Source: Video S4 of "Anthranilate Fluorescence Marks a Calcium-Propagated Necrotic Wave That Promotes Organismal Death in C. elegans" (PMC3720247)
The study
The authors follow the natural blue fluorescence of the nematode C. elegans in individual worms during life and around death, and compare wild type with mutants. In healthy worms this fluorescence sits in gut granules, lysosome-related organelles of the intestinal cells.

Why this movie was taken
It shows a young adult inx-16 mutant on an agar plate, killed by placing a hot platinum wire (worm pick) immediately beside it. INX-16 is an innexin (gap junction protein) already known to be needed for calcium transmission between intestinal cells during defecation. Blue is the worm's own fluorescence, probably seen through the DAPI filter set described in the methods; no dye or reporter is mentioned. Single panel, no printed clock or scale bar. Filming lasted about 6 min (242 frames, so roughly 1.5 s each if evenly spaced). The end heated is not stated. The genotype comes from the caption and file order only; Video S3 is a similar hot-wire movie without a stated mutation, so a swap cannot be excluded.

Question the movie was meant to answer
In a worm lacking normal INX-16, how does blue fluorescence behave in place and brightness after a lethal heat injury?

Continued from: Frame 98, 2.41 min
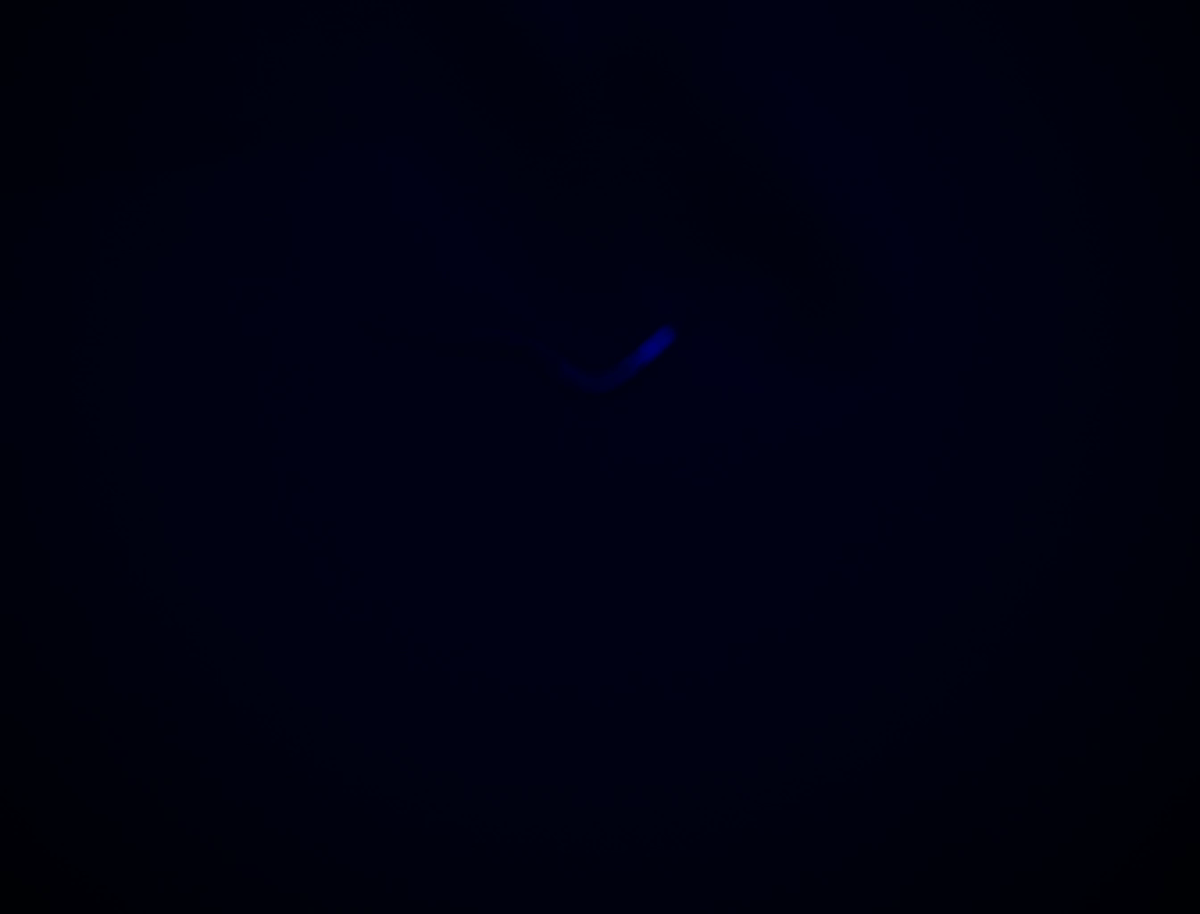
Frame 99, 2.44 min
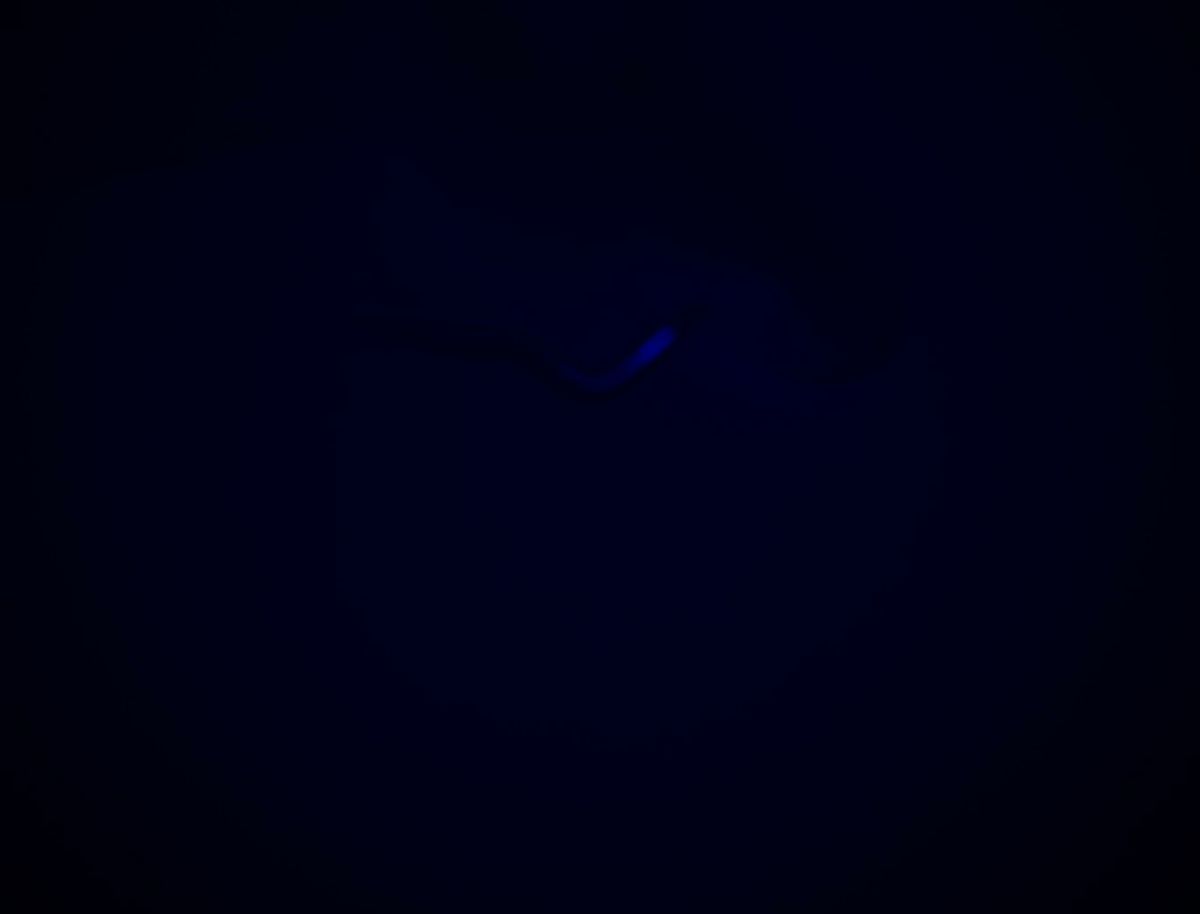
The gut itself has not visibly changed in these 2 s, but brief brightening of the agar now silhouettes the unlit body, which puts the injury in anatomical context. A short, dark, narrow stretch continues past the blunt flank, so the worm does not end there. The gut probably does, giving way to the pharynx or to the tail behind the anus, neither of which has intestinal granules. This supports the guess that the blunt edge is a gut boundary, though it does not say which end was heated.

In the other direction, a long dark body continues beyond the faint tail. Roughly half the worm, presumably including many intestinal cells, is still unlit, so granule failure has not crossed the whole gut after nearly 2.5 min. This fits a weakened relay without INX-16, but limited heating would do the same. The slightly brighter core is within the illumination flicker, so it is not new fluorophore release.

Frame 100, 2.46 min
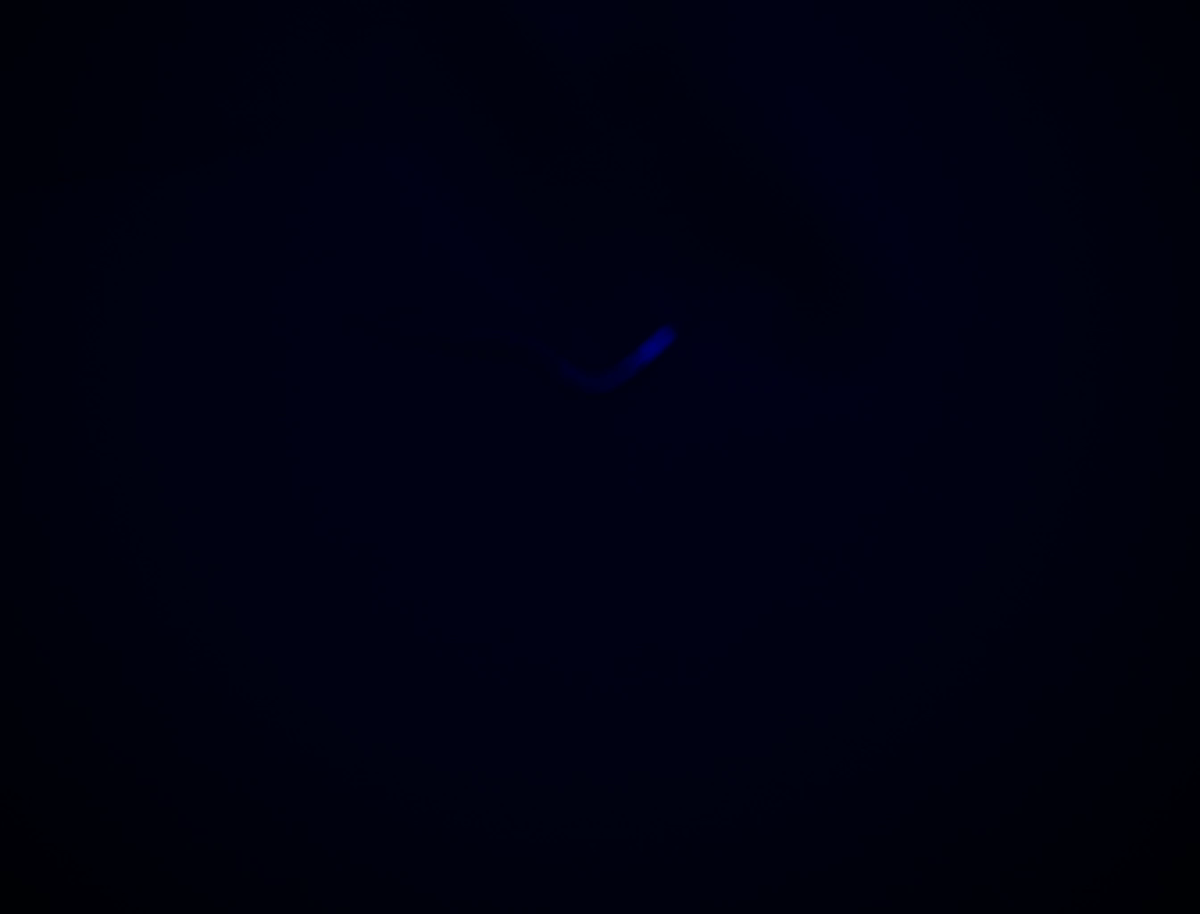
The gut shows no visible change over this 1.5 s. The bright segment keeps its level and the tail keeps its course around the bend, with only a flicker-sized dip as the agar darkens and the unlit body loses its silhouette.

This mismatch is informative: if the agar had dimmed because excitation weakened, the gut fluorophore should have dimmed with it in proportion. Much of the agar's flicker is therefore probably stray light rather than excitation, and earlier notes leaned too heavily on agar as a measure of illumination. The bright cells' long, gradual fading is then better explained by leakage or bleaching, though lamp drift remains possible.

The broad, blurred dark shape beyond the blunt end has lain there since filming began. If it is the wire or its shadow, the wire was already in place, and the brightest cells lie at the end of the gut nearest to it, where heat should have been strongest. That fits injury before or near the start of filming, though the shape is too blurred to identify.

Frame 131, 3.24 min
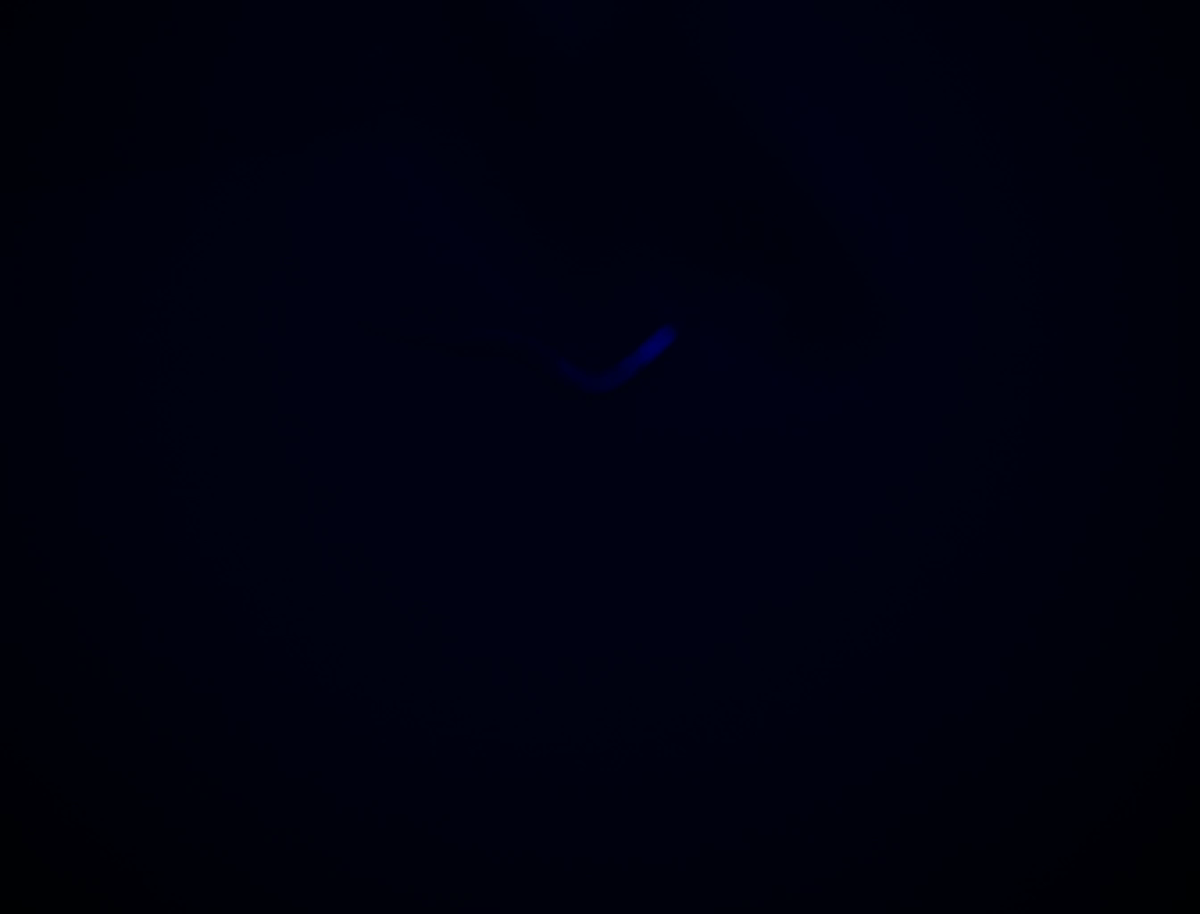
The injured gut keeps evening out without recruiting new cells. Over these 47 s the bright core and its flank fade by about a seventh, while the recruited gut brightens along its whole length, by roughly a fifth to a third, with the largest relative gain past the bend. The last note to find the tail steady covered only seconds, so the suggestion at 2.41 min that these cells had perhaps reached their limit of breakdown now looks premature.

The step at the core's edge is softer, mostly because the core has dimmed. Leakage across that edge should favour the nearest cells, but the gain reaches the far tail at least as strongly, so granules are probably failing slowly in place, with some seepage from the core not excluded.

The tail still ends at about the same place past the bend, and the body beyond it reappears as a dark line against the agar, so most of that gut shows no strong glow. A stalled front fits weak relay without INX-16, or too little heat reaching those cells. No fresh burst has begun, which favours injury before or near the start of filming.

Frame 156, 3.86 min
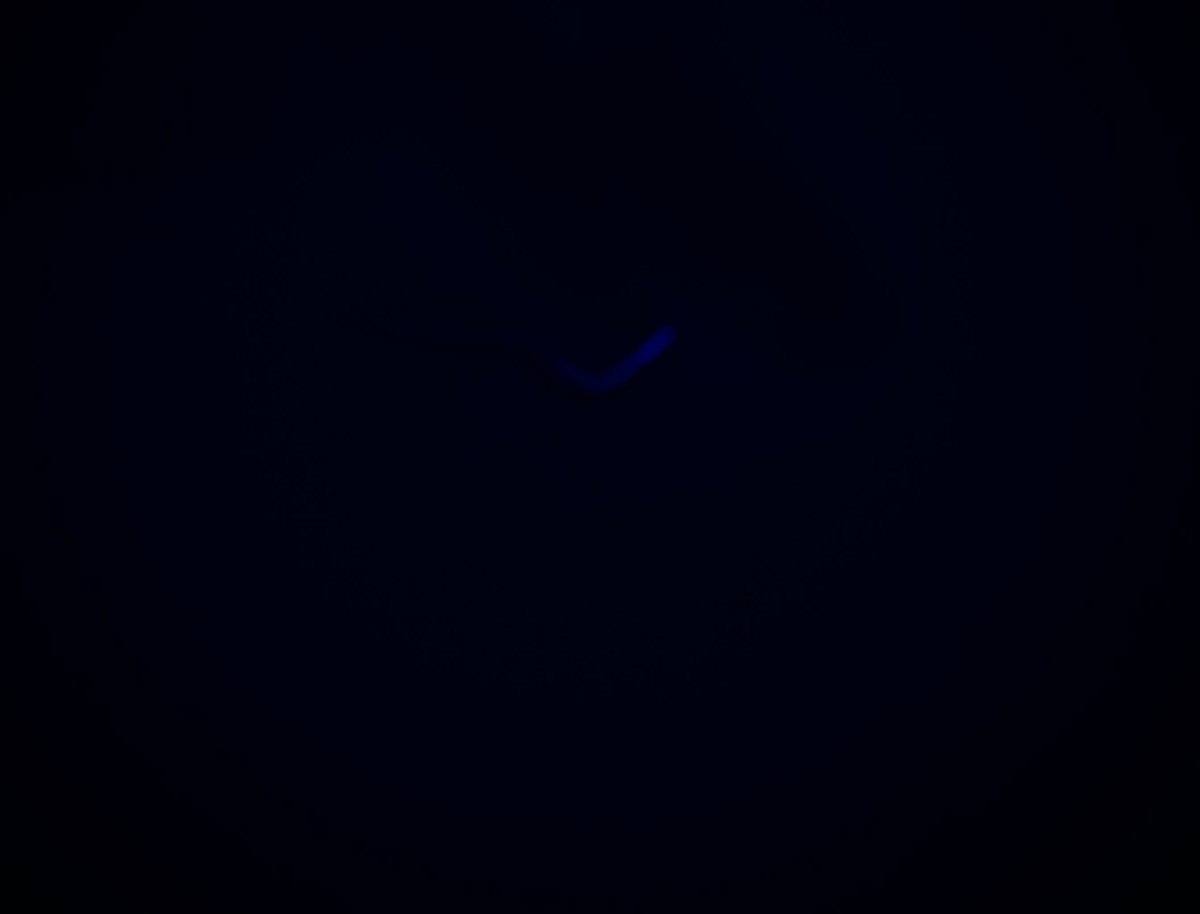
The gut cells already recruited keep brightening slowly, while the first-injured cells fade further and no new stretch clearly joins in. Over these 37 s the tail gains roughly a seventh along its whole length, including the part beyond the bend, even though the agar ends darker. The core dims gradually, so its step down to the tail is softer again.

Leakage from the core should favour the nearest cells, so a gain that again reaches the far tail supports granules still failing in place, with some leakage probably adding to it nearer the core.

The front still ends just past the bend, and the body beyond remains a dark line. Recruitment has therefore nearly stopped while slow change continues behind it, which fits a death signal poorly relayed without INX-16. Heat falling off with distance remains an equal alternative.

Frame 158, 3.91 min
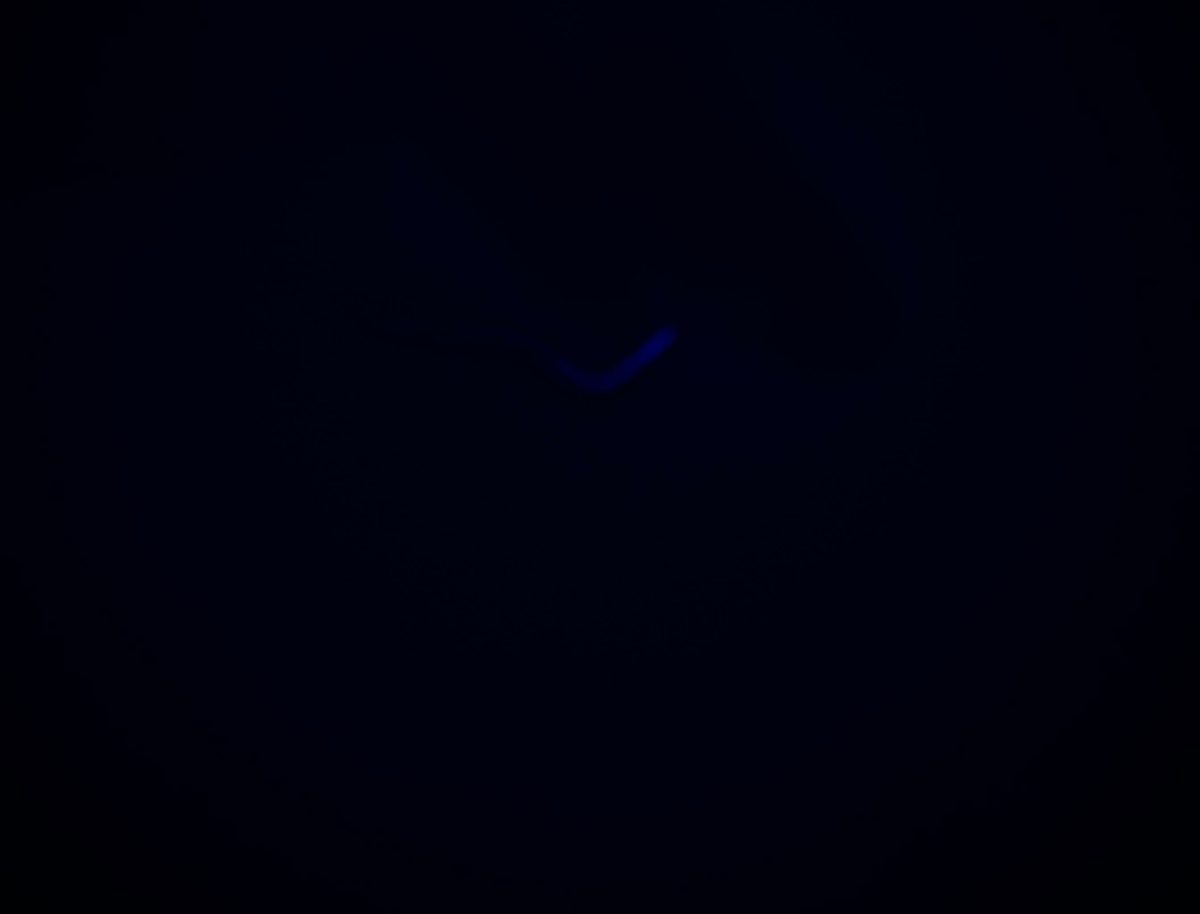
The gut did not visibly change over these 3 s. The first-injured cells, the softened step at their edge and the dim tail past the bend keep their places and relative brightness, and no new cells are recruited. The agar brightens and falls back while the gut signal barely follows, so this adds nothing to the slow brightening of the tail suggested in the last note; change at that pace would be too small to see here.

The brief glow again silhouettes the body beyond the tail as a thin dark line, which probably means its gut cells still emit less than the agar's stray light. That darkness reports only that little fluorophore has become bright there. It does not show that the cells are alive: they could be dying with granules still intact and their contents quenched. The fixed posture suggests that the worm as a whole is dead or paralysed, so a stalled fluorescent front need not mark the limit of death.

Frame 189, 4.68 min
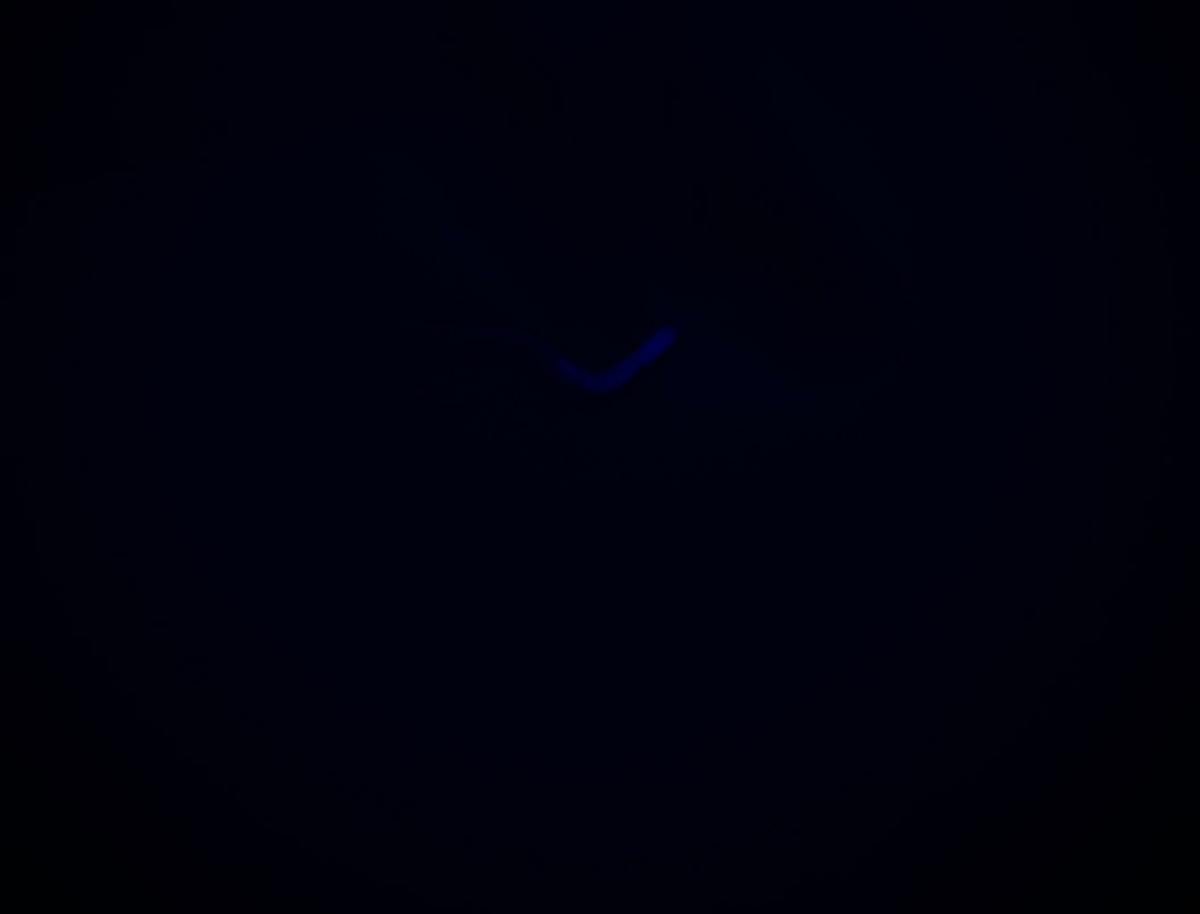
The recruited gut cells make their clearest gain in fluorescence so far while the first-injured cells fade, so the lit stretch is now closer to uniform. Over these 46 s the recruited cells brighten by roughly a quarter to a third along their whole length, including past the bend, while the core loses only about a tenth and the agar dims. Summed along the gut, the gain is nearly three times the core's loss. Leakage alone could not supply that unless the fluorophore brightens on leaving, so new fluorophore is probably being unquenched as granules fail there.

The far end has become more distinct without moving forward. Freely diffusing fluorophore should have carried that edge onward as the tail filled, so the signal is probably held inside cells, with the edge perhaps lying at a boundary between intestinal rings. A slight narrowing where core meets tail may be another such boundary, though single cells are not resolved.

Recruitment thus remains stalled while recruited cells still change. Poor relay without INX-16 would explain this, but so would a limit to the heated zone.

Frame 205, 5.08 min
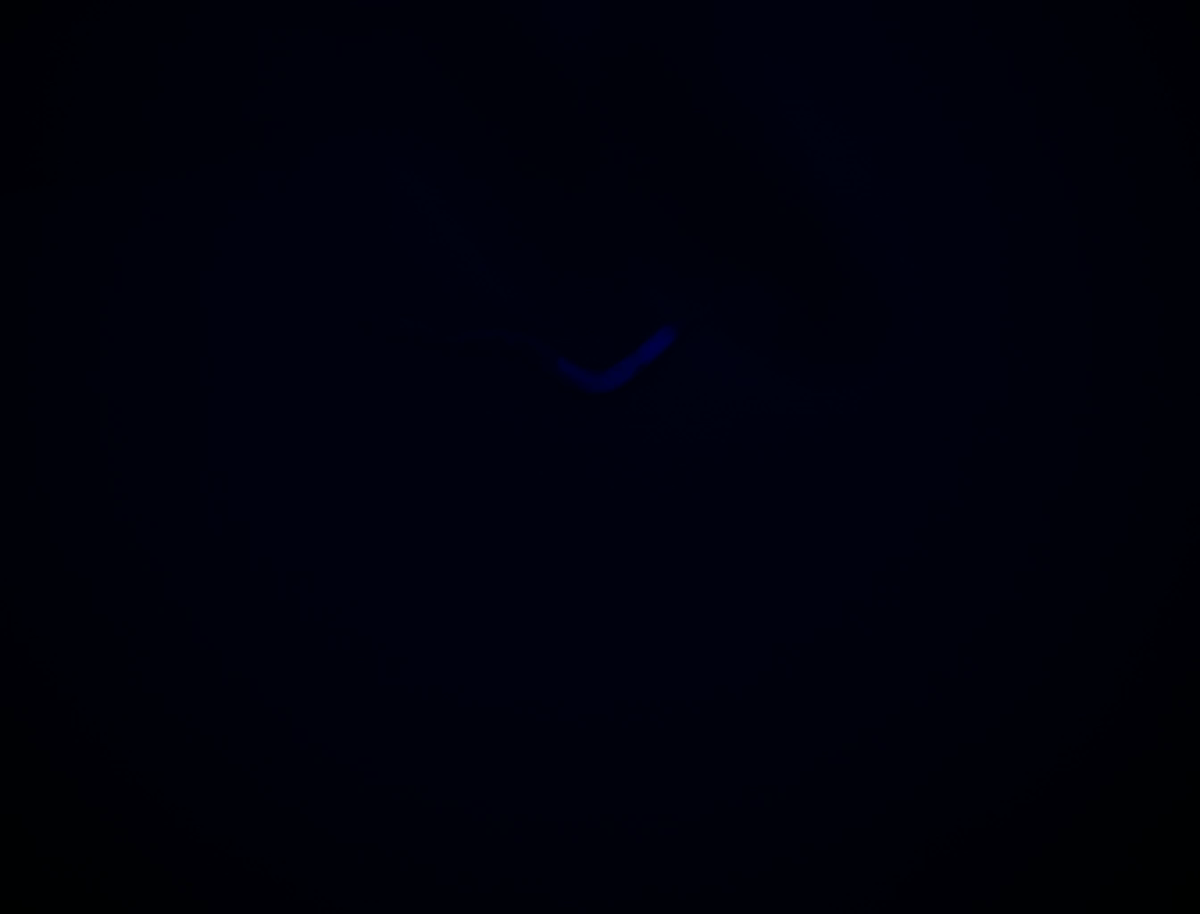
The recruited gut cells are still brightening, so granule failure there is probably continuing. Over these 24 s they gain a little under a tenth along the stretch, while the first-injured cells lose about a twentieth and remain slightly the brighter. These changes are slow and easy to miss by eye, but they continue the trend of the last minutes in the same direction.

The slight narrowing where core meets tail keeps its place, so it is probably a real feature of the gut or body rather than noise. It could be a border between intestinal rings or local heat damage. The far edge past the bend also stays put, with no gut beyond it lighting up. Fluorophore therefore still seems largely confined to the recruited cells. A failed relay without INX-16 remains possible, but an edge to the heated zone would look the same.

